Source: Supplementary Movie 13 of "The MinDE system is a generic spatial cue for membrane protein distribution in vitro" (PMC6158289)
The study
The authors rebuild the bacterial MinD/MinE system without cells, from purified proteins and ATP on flat supported lipid bilayers, and test whether it affects other, unrelated molecules attached to the same membrane. MinD is an ATPase that binds membrane; MinE stimulates its ATPase activity and its release.

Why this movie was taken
It tests a long DNA cargo, as a simple model of a DNA-membrane tether. Linear 2000 bp double-stranded DNA (from phage lambda) carries Cy5 at one end and biotin at the other, which holds it to unlabelled streptavidin anchored on biotinylated lipids. The reaction is started with 1 µM MinD (30% EGFP-MinD), 1 µM MinE and 2.5 mM ATP. Left panel, green: EGFP-MinD. Right panel, cyan: the DNA (Cy5), same field. Confocal view of the membrane. The printed clock runs from 0 to 2879 s; whether 0 s is exactly the moment of addition is not stated. Scale bars 50 µm.

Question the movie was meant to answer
How are MinD and the anchored DNA each distributed on the membrane over time, and is there any relation between the two?

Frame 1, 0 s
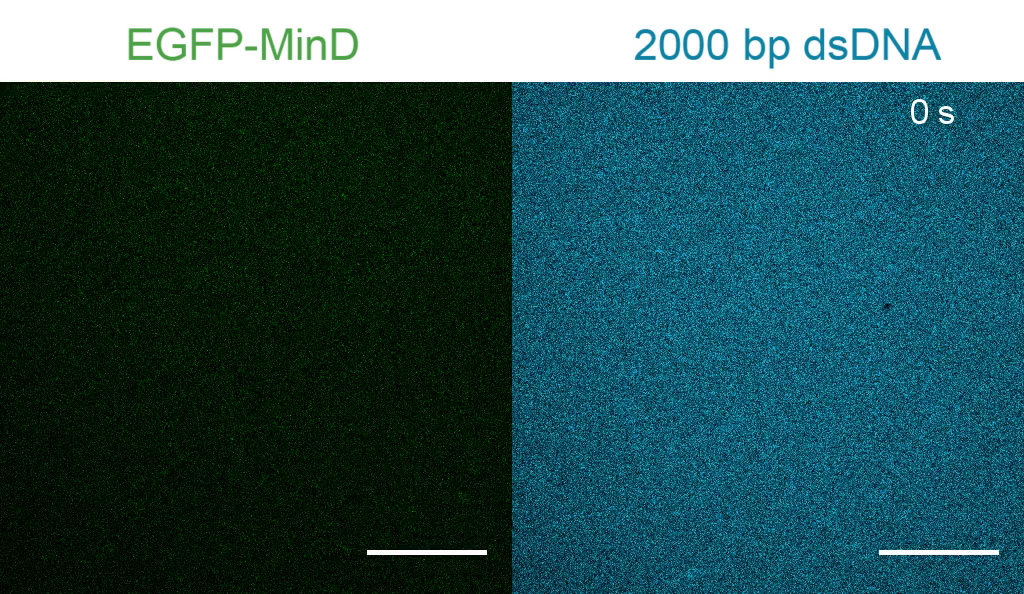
The Min system normally keeps *E. coli* division at midcell by oscillating from pole to pole. MinD dimerises when it binds ATP and inserts amphipathic helices into the membrane, where bound MinD helps recruit more. It also recruits MinE, which triggers ATP hydrolysis and sends MinD back into solution to exchange its nucleotide and rebind. On flat bilayers in other work, this cycle organises itself into travelling waves or standing patterns.

Here it shares the membrane with DNA that has no designed role in the cycle. Each duplex, about 0.7 µm if fully stretched but probably a loose coil, is held at one end by streptavidin on lipids, so the anchor can diffuse if those lipids are fluid. The test is whether MinD and MinE, fuelled by ATP, rearrange this bystander. Any later match would still need interpretation, since MinD has been reported to bind DNA and tether it to membrane in an ATP-dependent way (PMC3792344).

At 0 s EGFP-MinD gives only a faint, even haze, with no patches or fronts even in the close-up. With no MinD-free membrane to compare, it could be a thin bound layer, protein just above the membrane, or background. The Cy5-labelled DNA covers the bilayer densely and almost evenly, its gentle dimming toward the edges probably reflecting illumination. The cargo is therefore in place and unpatterned before MinD organises, giving a baseline for any later redistribution.

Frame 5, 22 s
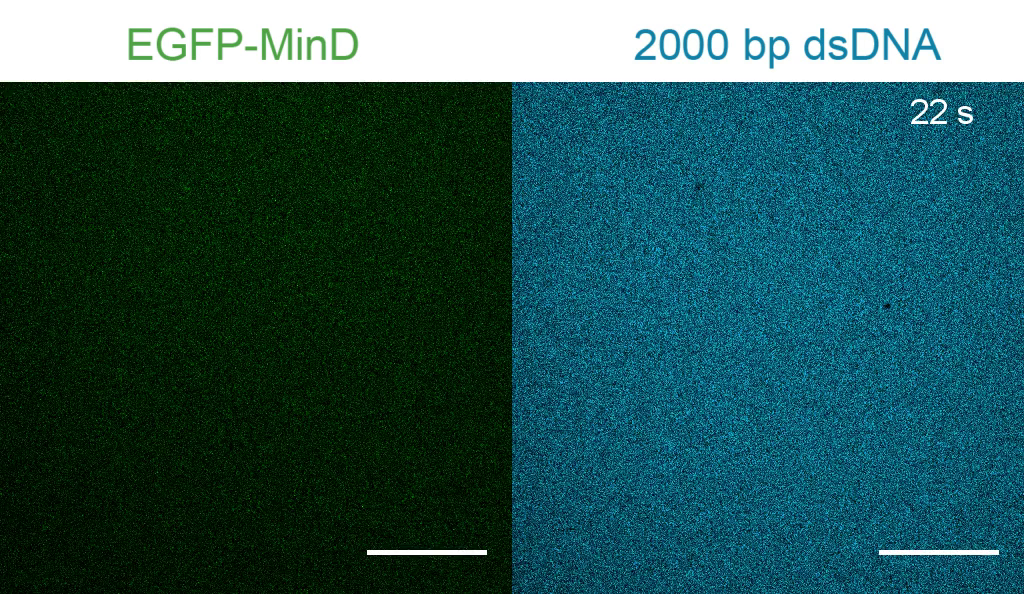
MinD is probably loading onto the membrane, but it has not yet organised. The mean EGFP-MinD signal rises by roughly a quarter over these 22 s, evenly and without a front or a clear patch. A confocal section at the membrane also collects some EGFP-MinD from the solution just above, so protein still mixing in could contribute. If it is binding, cooperative recruitment and MinE's release of MinD have not yet broken the uniformity; MinE may still be too sparse on the membrane to clear any one place.

The anchored DNA keeps its even, dense coverage, as expected if rearranging it requires a MinD pattern. One tiny DNA-free spot stays fixed throughout, probably a membrane defect or stuck particle. A second, fainter one becomes clear toward 22 s but is too small and isolated to count as a response to MinD. So far, neither molecule is patterned, and no relation between them can be read.

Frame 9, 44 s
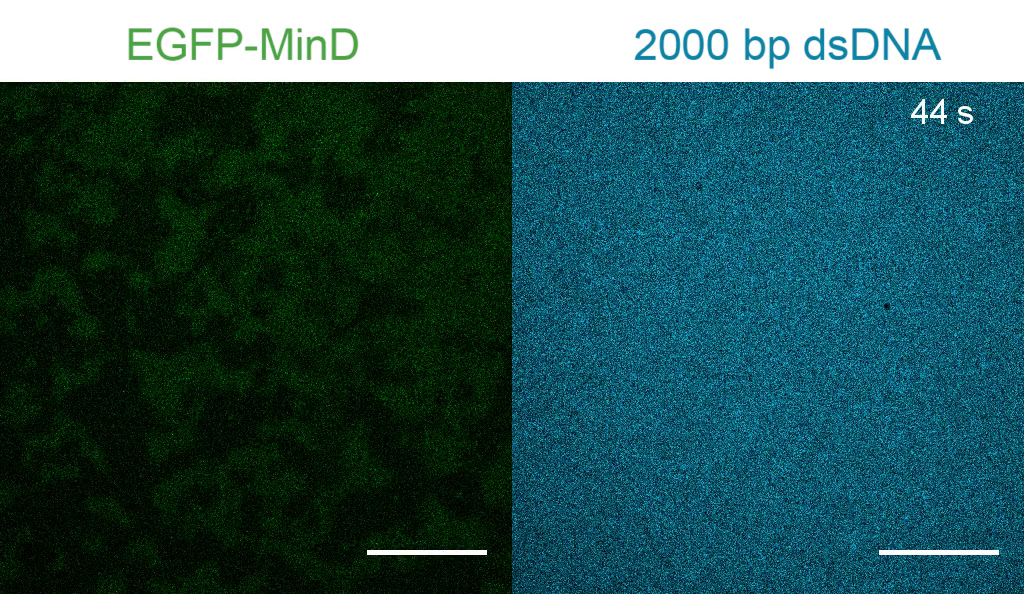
MinD has now broken the uniformity, and it does so by clearing from the membrane rather than by nucleating patches. The nearly even layer stops thickening by about 22 s and holds steady while the first faint MinD-poor holes open at 33 s. More appear and widen by 38 s, and by 44 s they merge into a maze of gaps and MinD-rich islands tens of micrometres across.

Probably enough MinE has gathered in places to release MinD faster than it rebinds, while cooperative recruitment keeps the islands loaded. MinE is unlabelled, so this is inferred. The gaps fall below the earlier even signal, so much of that signal was probably bound MinD.

The anchored DNA still looks even by eye, and it is even at 33 s. By 44 s, however, averaged over the whole pattern, it is about 3% sparser under the forming islands than in the gaps. The DNA therefore seems to respond within a few seconds of the first MinD contrast, even at low MinD density. Either tethers shift slightly off the islands, or their Cy5 ends move out of focus there.

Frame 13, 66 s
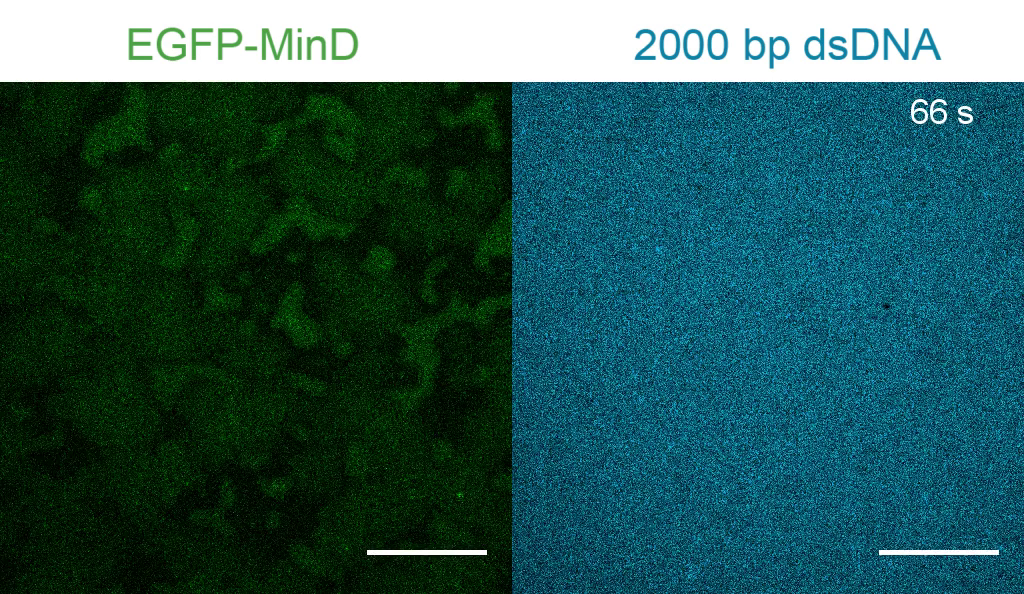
MinD has gone from clearing to reloading, so the system is now alternating in place. Until 55 s the gaps emptied further while the surviving islands sharpened and brightened, which fits cooperative recruitment keeping them loaded. From 61 s MinD returns to the gaps as broad, diffuse patches, and by 66 s it covers much of the membrane. Meanwhile many islands shrink or fade into the new layer.

Released MinD has probably exchanged its nucleotide and is rebinding where MinE has become scarce, while MinE builds up on the old islands and strips them. MinD-poor margins persist around the remaining islands, which would fit MinE lingering at their edges, though MinE is unlabelled. Those margins also make a general rise in dissolved EGFP-MinD an unlikely explanation for the refilling.

The anchored DNA follows inversely, too faintly for the eye. Averaged over the field, it is about 5.5% sparser under the islands than in the gaps at 55 to 61 s, and this falls to about 2.5% at 66 s as MinD refills the gaps. The difference grows and shrinks with the MinD contrast, so it is a response to the pattern and not a fixed unevenness of the bilayer.

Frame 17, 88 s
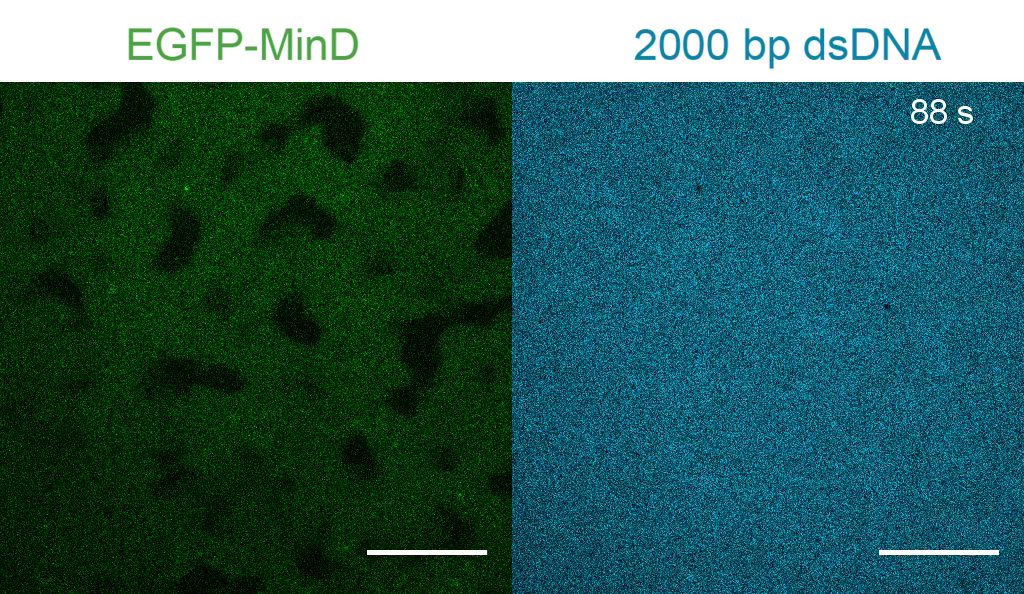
MinD completes the swap begun earlier: the old islands become the emptiest parts of the membrane while MinD loads densely around them. At 72 s the islands fade and narrow between MinD-poor margins, and by 77 s many have become gaps of nearly the same outline. MinD is therefore being exchanged in place through solution rather than carried off by a travelling front. Retaining these shapes requires a local memory, most likely MinE that stays on the islands and keeps releasing MinD. The erosion from the edges supports MinE being concentrated there.

Refilling is slower. The surrounding layer keeps thickening to 88 s; small gaps close first and large ones shrink inward, probably as MinE leaves and neighbouring MinD recruits more.

The anchored DNA reverses with MinD. Averaged over the old island areas, DNA goes from about 2.5% poorer than the former gaps at 66 s, to even at 72 s, to 3 to 4% richer at 77 to 88 s. The change is invisible by eye, but its reversal in the same membrane rules out a fixed patchiness. One fixed DNA-poor speck coincides with a bright MinD speck, but this is probably an aggregate or defect.

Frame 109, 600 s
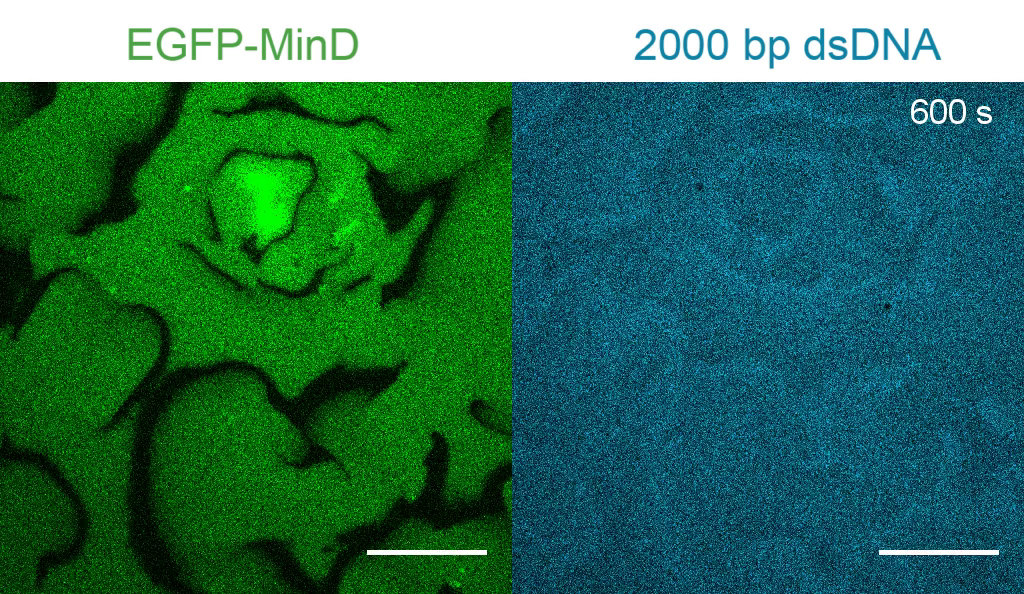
MinD has gone from in-place swapping to travelling waves, and the anchored DNA now carries a faint inverse copy of them that can be seen by eye. MinD more than doubles in mean density, approaching a plateau near 500 s. After another round of gaps near 130 s, gaps become crescents by about 180 s and then curling, moving troughs. One that opened near 550 s has spread outward as a curved front by 600 s. MinD thins gradually into its inner side but ends sharply on the outer side, as expected if MinE strips one band's rear while the next reloads behind it.

A very dense MinD patch appears abruptly at about 222 s, probably an aggregate or membrane fragment that landed. It is partly stripped near 490 s and reloads, so it takes part in the cycle.

DNA forms pale ridges that follow the troughs. Its excess there over MinD-covered membrane grows with MinD loading, from about 5% to nearly 10%, so most DNA remains beneath MinD. MinD probably pushes mobile tethers aside by crowding or friction; bleed-through or strong MinD–DNA binding would instead predict matching patterns. The slight Cy5 dimming is probably bleaching, though some DNA loss is possible.

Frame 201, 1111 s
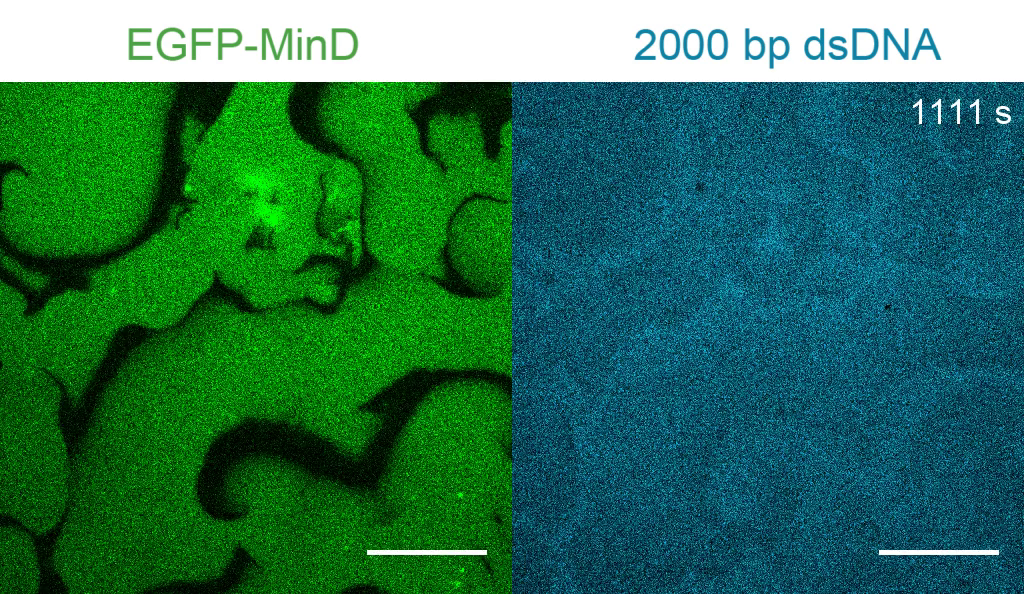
MinD now keeps turning over in self-renewing waves. In the latest cycle a hooked trough reappears close to its former place after about 90 s, while others sweep outward at roughly 0.5 to 1 µm/s. New waves start where MinD thins inside a loaded area, as at 1034 s; its middle then refills, leaving an expanding curl. ATP is evidently not yet limiting.

The dense patch is now smaller and fragmented. It is eroded from its edges after its surroundings and then partly reloads; a deposit or local membrane difference probably slows its release.

The anchored DNA still forms faint ridges along the troughs, redrawn as they move. This strengthens the inverse relation: the ridges are a renewable response, not a fixed scar. Their contrast reached about 10% near 800 s and is about 9% now, probably because one small anchor offers MinD little to push and diffusion erases each displacement. Averaged over whole cycles, the DNA has also become unevenly spread by about 4% across the field, sparser around some wave sources, so the waves may carry it slowly outward; drift in illumination or focus is not excluded. MinD could instead be changing the height of the Cy5 end, mimicking part of the effect.

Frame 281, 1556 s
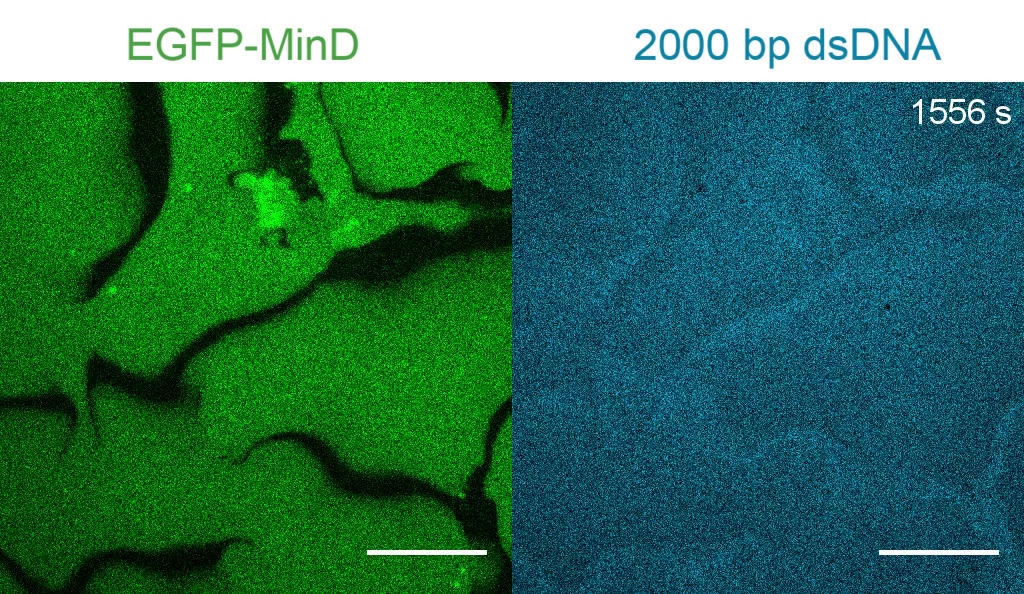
MinD and MinE are still cycling in a sustained wave regime, with no sign after nearly 26 min that ATP is running out. A MinD-poor tip at 1467 s widens into a hook by 1489 s and sweeps outward at about 0.5 to 1 µm/s. Near 1517 s it meets a trough below; the two reconnect, and by 1556 s they form the long trough across the middle, close to where its predecessor lay about 90 s before, with a new free trough end left beneath. The period is therefore much as at 1111 s. The dense MinD patch persists in the same place while its surroundings are stripped and reloaded, which supports a fixed local difference there.

The anchored DNA now shows longer, more continuous ridges because the troughs are longer; their contrast, about 8%, is not higher than before. Where two troughs nearly meet, the narrow MinD strip between them lies over a DNA-poor line, as expected if MinD moves tethers into the adjacent free membrane. In each cycle DNA peaks within about 6 s of clearing, relaxes as MinD reloads, and is sparsest just ahead of the next trough. MinD density alone does not predict this: DNA is about 6% sparser before a trough than after it at the same MinD level, which fits sideways displacement better than a height change set by MinD. MinE, unseen here, could still contribute.

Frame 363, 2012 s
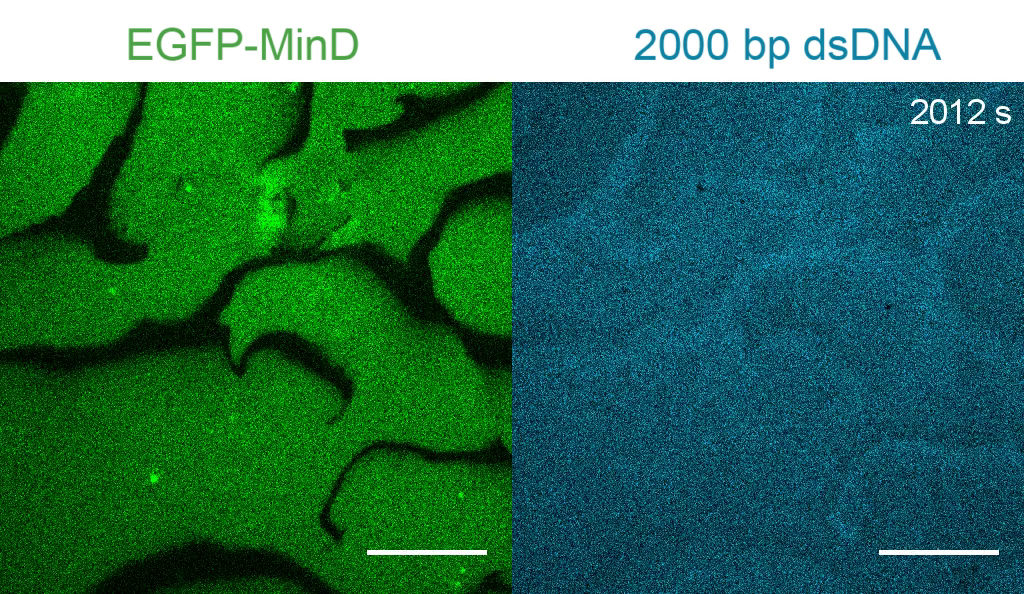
MinD and MinE have kept the same wave regime for over half an hour, with a period still near 90 s and fronts moving at about 0.5 to 1 µm/s, so ATP supply remains adequate. The latest cycle shows how one source renews itself. A MinD-poor crescent present at 1923 s grows into a curl, whose outer end touches a trough advancing from below by about 1945 s and whose inner tip reaches it by about 1970 s. The two troughs reconnect: the curl's outer arc joins the long trough, while a free end is left behind and forms a new hook by 2012 s, close to the old one. As near 1517 s, this hook comes from a broken trough, like a spiral core, and not from thinning inside a loaded area. The dense MinD patch stays put while neighbouring membrane empties and reloads.

DNA forms a faint ring that expands with the curl. The MinD-covered membrane it encloses is about 6% DNA-poorer than that ahead of the front, but this area was already as depleted over the previous cycle. Repeated passes may therefore have pushed tethers outward from the source, rather than this one curl. Ridge contrast is no higher than at 1556 s, so displacement probably stays balanced by diffusion; a DNA height change is still possible.

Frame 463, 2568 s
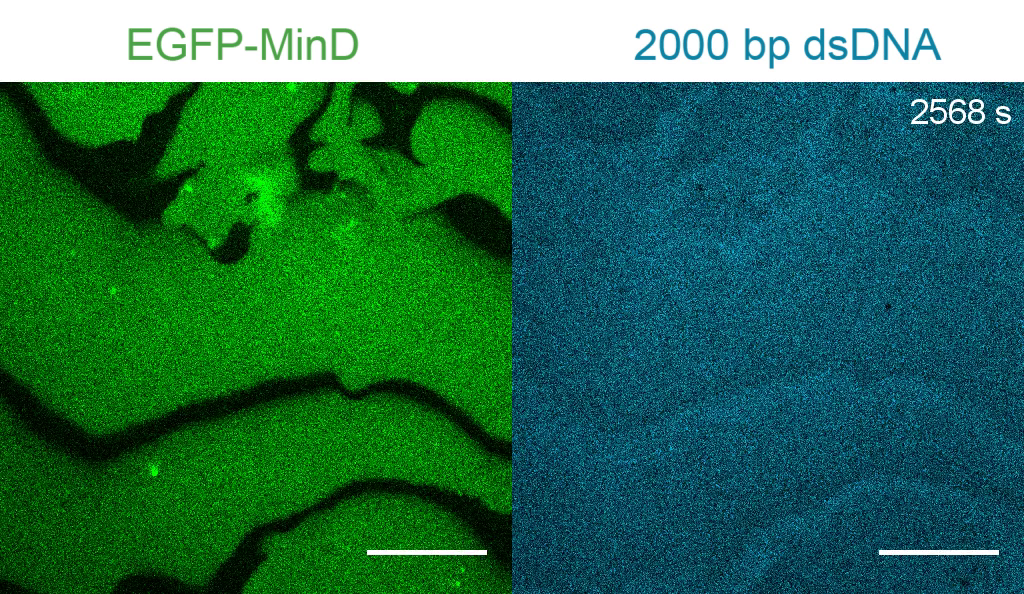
MinD and MinE still cycle with a period near 90 s after about 43 min, so ATP remains sufficient, but the waves are more orderly through the middle and lower membrane. Long MinD-poor troughs now sweep upward at about 0.6 to 1 µm/s, each taking its predecessor's place a cycle later. A small hook is still attached to the main trough at 2468 s, far to the side of the central hook seen at 2012 s. It closes around an island of MinD, the island clears by 2490 s, and the remnant refills by about 2518 s. The free end is thus lost and the trough runs on unbroken, which explains the new order.

Around the persistent dense MinD patch, order breaks down. A MinD-poor crescent beside it swings outward, joins the passing trough, and reappears in nearly the same place by 2568 s. The patch probably acts as an obstacle that pins a re-entrant wave.

Anchored DNA forms long faint arcs along the two main troughs and brightens locally within the crescent near 2490 s. Contrast is not higher than before, again suggesting weak displacement offset by diffusion, though a DNA height change remains possible.

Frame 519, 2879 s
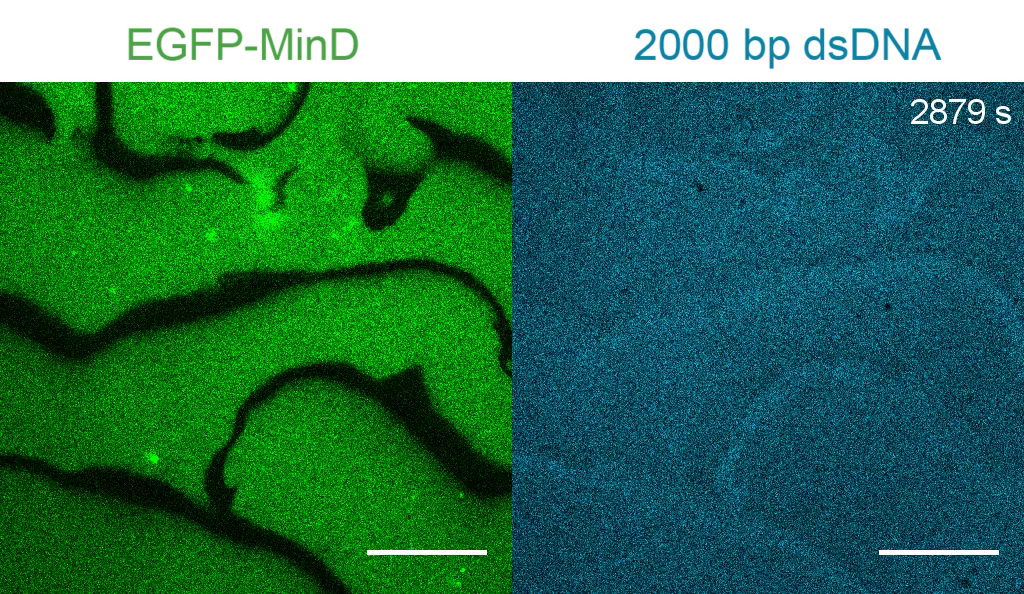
MinD and MinE are still making waves after 48 min, with a period near 90 s and troughs moving at about 0.5 to 0.7 µm/s, so ATP has not run out. The order I described at 2568 s in the lower membrane was temporary. A forked trough there reconnects near 2801 s, freeing an end that curls by 2813 s. It lengthens into a hook and meets the next trough by 2879 s, rebuilding the fork close to its old place. Repeated reconnection, as at 2012 s, can therefore sustain a source.

The dense MinD patch breaks the passing trough into two arms near 2835 s, supporting its role as an obstacle where MinD is probably released more slowly.

The anchored DNA again forms faint arcs along troughs, including the new hook from about 2857 s. Overall, the relation is inverse, renewable and weak, with most DNA remaining under MinD. Crowding or friction opposed by diffusion fits best, but a height change of the Cy5 end is still possible.

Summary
MinD binds the membrane with ATP and helps recruit more MinD. MinE, unlabelled here, triggers hydrolysis and release, and nucleotide exchange lets MinD rebind. A thin, even MinD layer formed first, then broke into gaps and islands from about 33 s. By 66–88 s these had swapped places locally, probably because lingering MinE kept clearing the islands. Gaps became crescents by about 180 s, and by 600 s MinD was far denser and cut by travelling MinD-poor troughs, which continued to 2879 s with a period near 90 s and speeds mostly of 0.5–1 µm/s, so ATP remained sufficient.

At the kymograph's one location, MinD builds up over roughly the first 500 s, and each trough takes only about a fifth of a cycle or less. The bands break and rejoin at about 200–550 s and again after 2100 s, so wave order was repeatedly lost and rebuilt.

The anchored DNA started even. From 44 s, averaged over the field, it was slightly sparser under MinD, and when MinD swapped places the DNA difference reversed too. By 600 s it formed visible faint ridges along the troughs, redrawn as they moved, while most DNA remained under MinD.

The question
MinD is distributed as broad, dense bands separated by moving troughs. The anchored DNA is nearly even, but slightly enriched where MinD is scarce. The relation is inverse, weak and renewable. It is absent at 33 s, about 3% at 44 s and 5.5% at 55–61 s, too faint to see by eye. It rises to about 10% near 800 s, then stays near 8%. DNA keeps pace with MinD to within about 6 s.

The movie answers the distribution question clearly, but the cause only partly. Matching bleed-through cannot explain an inverse pattern. Displacement by crowding or friction fits. DNA is about 6% sparser just ahead of a trough than just after it at equal MinD density, so a height change of the free Cy5 end set by MinD alone fits less well. One that also depends on MinE is not excluded, and no control without MinE or ATP is shown here.

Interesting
1. Weak DNA contrast may reflect timing, cargo or both. Troughs are roughly 4–11 µm wide and pass within about 20 s, so an anchor diffusing near 1 µm²/s (an assumed value) would blur over a similar distance. In the study's matching movie with 300 bp DNA, the same comparison gives about 14–18%, though anchoring may differ. The cause is a guess. Measure anchor diffusion by FRAP, change wave speed, DNA length or the number of anchors, and move Cy5 to the anchored end to test the height alternative.

2. The dense MinD patch appears within one frame at about 222 s, shrinks after 600 s, yet passing waves still break beside it. It probably landed as an aggregate or membrane fragment that MinD leaves slowly. DNA beneath it is at most about 2% sparser than around it, despite the very high MinD signal, so much of that MinD may sit above the bilayer. I am confident of the sudden start and persistence, but unsure of the cause. Label the lipids and MinE, and measure MinD turnover there.

3. Averaged over whole cycles, DNA becomes unevenly spread by 4–5% across the field by about 1100 s, sparser around some wave sources. Waves may carry tethers slowly outward, but illumination or focus drift could contribute; confidence is low. Stop the cycle and see whether the DNA evens out.

4. Some fixed MinD-bright specks coincide with DNA-poor specks, far more often than chance, and DNA-poor specks rise from about a dozen to about 60. Immobile MinD aggregates could exclude DNA, or both could mark bilayer defects. Image lipid dye alongside, and test whether the MinD specks recover after bleaching or disappear when ATP is removed.

